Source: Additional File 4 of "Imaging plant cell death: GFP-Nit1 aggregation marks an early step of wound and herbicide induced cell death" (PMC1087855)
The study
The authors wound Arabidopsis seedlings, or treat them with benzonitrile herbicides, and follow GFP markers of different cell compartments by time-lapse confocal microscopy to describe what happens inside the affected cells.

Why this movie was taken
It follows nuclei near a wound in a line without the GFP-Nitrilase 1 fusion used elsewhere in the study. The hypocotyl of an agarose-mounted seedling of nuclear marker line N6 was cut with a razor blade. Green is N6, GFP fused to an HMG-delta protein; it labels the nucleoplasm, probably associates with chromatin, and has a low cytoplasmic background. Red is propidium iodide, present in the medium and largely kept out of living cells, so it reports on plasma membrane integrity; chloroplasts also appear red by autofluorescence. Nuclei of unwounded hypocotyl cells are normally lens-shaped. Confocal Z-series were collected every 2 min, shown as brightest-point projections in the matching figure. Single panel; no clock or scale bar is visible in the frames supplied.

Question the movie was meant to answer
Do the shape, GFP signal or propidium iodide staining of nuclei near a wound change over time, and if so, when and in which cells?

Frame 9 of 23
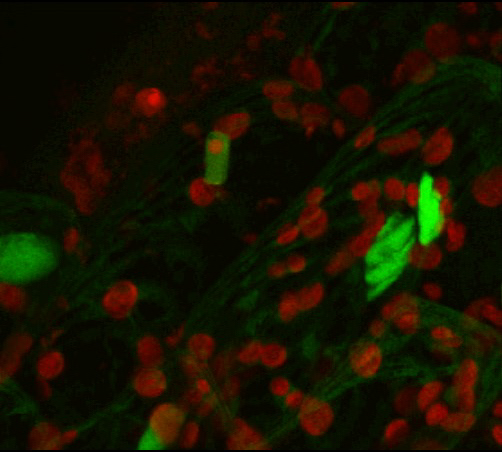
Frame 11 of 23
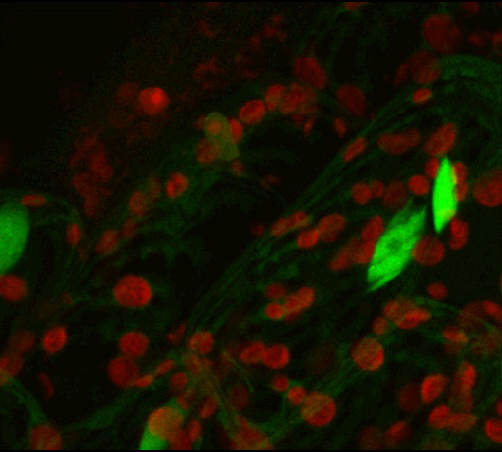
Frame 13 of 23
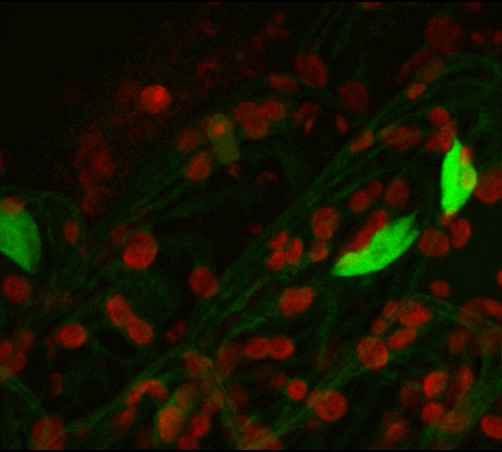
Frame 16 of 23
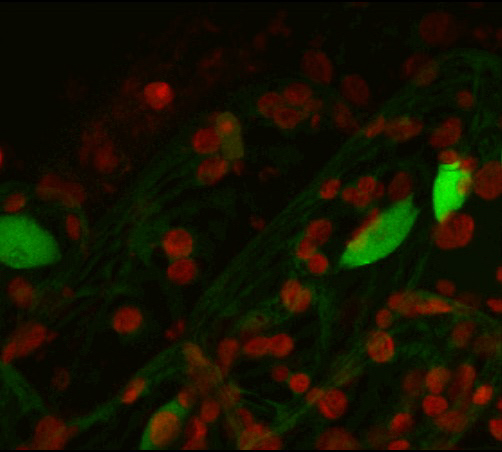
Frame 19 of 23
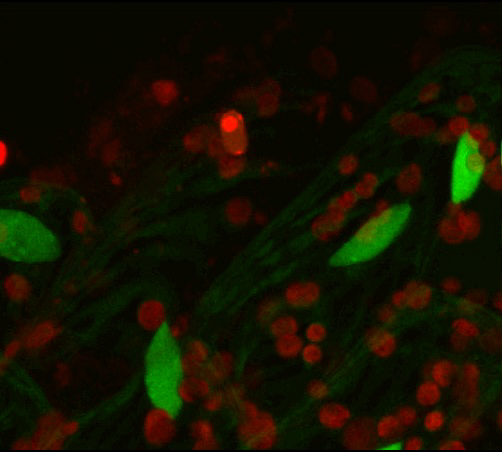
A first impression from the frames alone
GFP-HMG-delta falls in one fast step, plateaus, and a residue survives membrane failure. Seen: the nucleus loses about half its GFP over frames 8-10, then declines only slowly. Some green remains after the propidium iodide surge at frame 19. The nuclei farther in do not dim at frames 8-10, so bleaching or a gain change is unlikely. Inference: a step followed by a plateau suggests two reporter pools. A mobile pool could leave, be degraded or be acid-quenched early, while a chromatin-bound pool persists. A single whole-cell event about 16-20 min before membrane collapse, such as a pH drop or a change in the nuclear envelope, would fit. The drop begins near the first weak diffuse red, so a small leak may be the trigger.

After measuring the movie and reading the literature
Dying plant cell's nucleus loses its GFP early
In one plant cell beside a cut, the shrinking nucleus loses most of its green label within a few minutes, about 16-20 minutes before a red dye floods in. The paper reports this, and leakage into the rest of the cell is the likely but untested cause.

The tests that would settle the cause (raw summed stacks, a pH-stable reporter, FRAP, a second wounded N6 nucleus) cannot be run on these files. What follows is one nucleus, and the paper already reports its main event.

As the nucleus beside the cut shrinks from 4088 to about 1120 px over frames 1-9, its green brightens (median above background 56 to 101), as concentration would predict. It falls from 96 to 36 between frames 8 and 10 and levels off near 25-29. Green remains after propidium iodide surges at frame 19, and a purely red object shows only background green, so the residue is real. None of three neighbouring nuclei drops with it, and its own red and nearby chloroplasts do not dim to match. That argues against bleaching, gain or a simple depth shift.

Two corrections to the first reading. Projected total green declines from the start and is nearly halved by frame 8, so the sharp step belongs to brightness more than to amount. The late decline is partly shared by other nuclei.

Leakage from the nucleus is the best explanation. The loss ends as contraction ends, and cytoplasmic green in the same cell rises by about a third, whereas whole-cell acid quenching should lower it. The rise is small and fluctuating, and the lost label is not shown to be recovered. The paper's N7 marker visibly fills the cytoplasm after wounding, and dying root-cap cells lose nuclear GFP about 10 minutes before dye entry.

Two reporter pools remain possible. The residue stays above nearly all nearby cytoplasm until frame 19, and unbound N7 vanishes in 17 of 17 herbicide-treated nuclei. Against this, N7 also leaves a residue after wounding, herbicide is a different insult, and an Arabidopsis HMGB protein is highly mobile by FRAP. A leak as trigger has no support: integrated red is flat through the drop, though weak red is present earlier, as in Fig. 4D.

Fig. 3A shows this nucleus and times its decrease to 16-20 minutes, before dye staining. The text names destruction, pH and expulsion as causes and suggests N6 may be partly immobilised on DNA. New here are only the measured plateau and the post-dye residue, in one of one nucleus, with no cause tested.

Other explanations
1. Acid quenching of GFP, about 12%. For: root-cap cells acidify just before envelope leakage. Against: a whole-cell pH fall should dim faint cytoplasmic green, which instead rises. Caveat: some of that green may be autofluorescence, and nucleus-only quenching is not excluded.
2. GFP degradation, about 8%. For: lost GFP is not fully accounted for. Against: a 62% fall in about 4 min and then a plateau is not what steady proteolysis predicts. Not excluded.
3. Optical cause (depth shift, focus, tilt), about 10%. For: the nucleus moves and tilts by about 16 px at frames 9-10; late dimming is shared. Against: in-nucleus red, chloroplasts and other nuclei do not drop with it.
4. Retained chromatin-bound fraction, an add-on to leakage (overlaps the above): about 25% that it makes up most of the residue. For: N6 labels mitotic chromosomes; the residue exceeds nearly all nearby cytoplasm to frame 19; N7, reported not chromatin-associated, decays to zero in 17 of 17 nuclei in S6. Against: S6 is another insult with general GFP loss; N7 also keeps a residue in Fig. 3B; AtHMGB1-EGFP is highly mobile by FRAP; by frame 20 the residue is within the range of the brightest strands (95th percentile 27 against 24).
5. Small membrane leak as trigger, under 10%. Integrated red is flat through the drop. But weak red is present earlier, as in Fig. 4D at about 10 min, so slow early entry is not excluded.
6. Red bleed-through faking the residue: rejected.

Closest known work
PMC1087855 (source, opened): same nucleus, same drop, same order and same candidate causes. Left over: the measured plateau and post-dye residue.
PMC7615778 (nearest other paper, opened): Arabidopsis root-cap cell death. Abrupt NLS-GFP loss on envelope breakdown, before vacuole collapse and propidium iodide entry (about 10 min on average, up to 40); calcium rise and acidification just before. Same: fast nuclear loss, later dye. Differs: developmental death, free NLS reporters, pH-stable controls; nothing on a retained HMG fraction in the passages read.
PMC4535772 (opened): in tobacco BY-2, AtHMGB1-EGFP recovers in FRAP while histone H1.1 does not. Bears on the bound-pool idea; no cell death, and not necessarily the same HMG protein.
PMC10980337 (search entry only): commentary on root-cap death.

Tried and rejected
- Gain or bleaching at frames 8-10: rejected by 3 other nuclei. Late decline as wholly nucleus-specific: rejected.
- Depth shift: disfavoured by in-nucleus red and nearby chloroplasts, not excluded without raw stacks.
- Bleed-through as source of the residue: rejected.
- Red onset as trigger: no coincident step; frames 4-6 are confounded by chloroplasts.
- My earlier statement that the nucleus merely equals cytoplasm at frame 20 used a region reaching a second nucleus. Remeasured in a cleaner region, the nucleus is still above 91% of cytoplasm pixels, so simple equilibration is weaker than I first wrote. The same remeasurement strengthened the cytoplasm rise.
- First lens track merged two nuclei; component values used instead. A check and part of a check failed and were rerun.
- S8 as repeat: no usable nuclear marker.

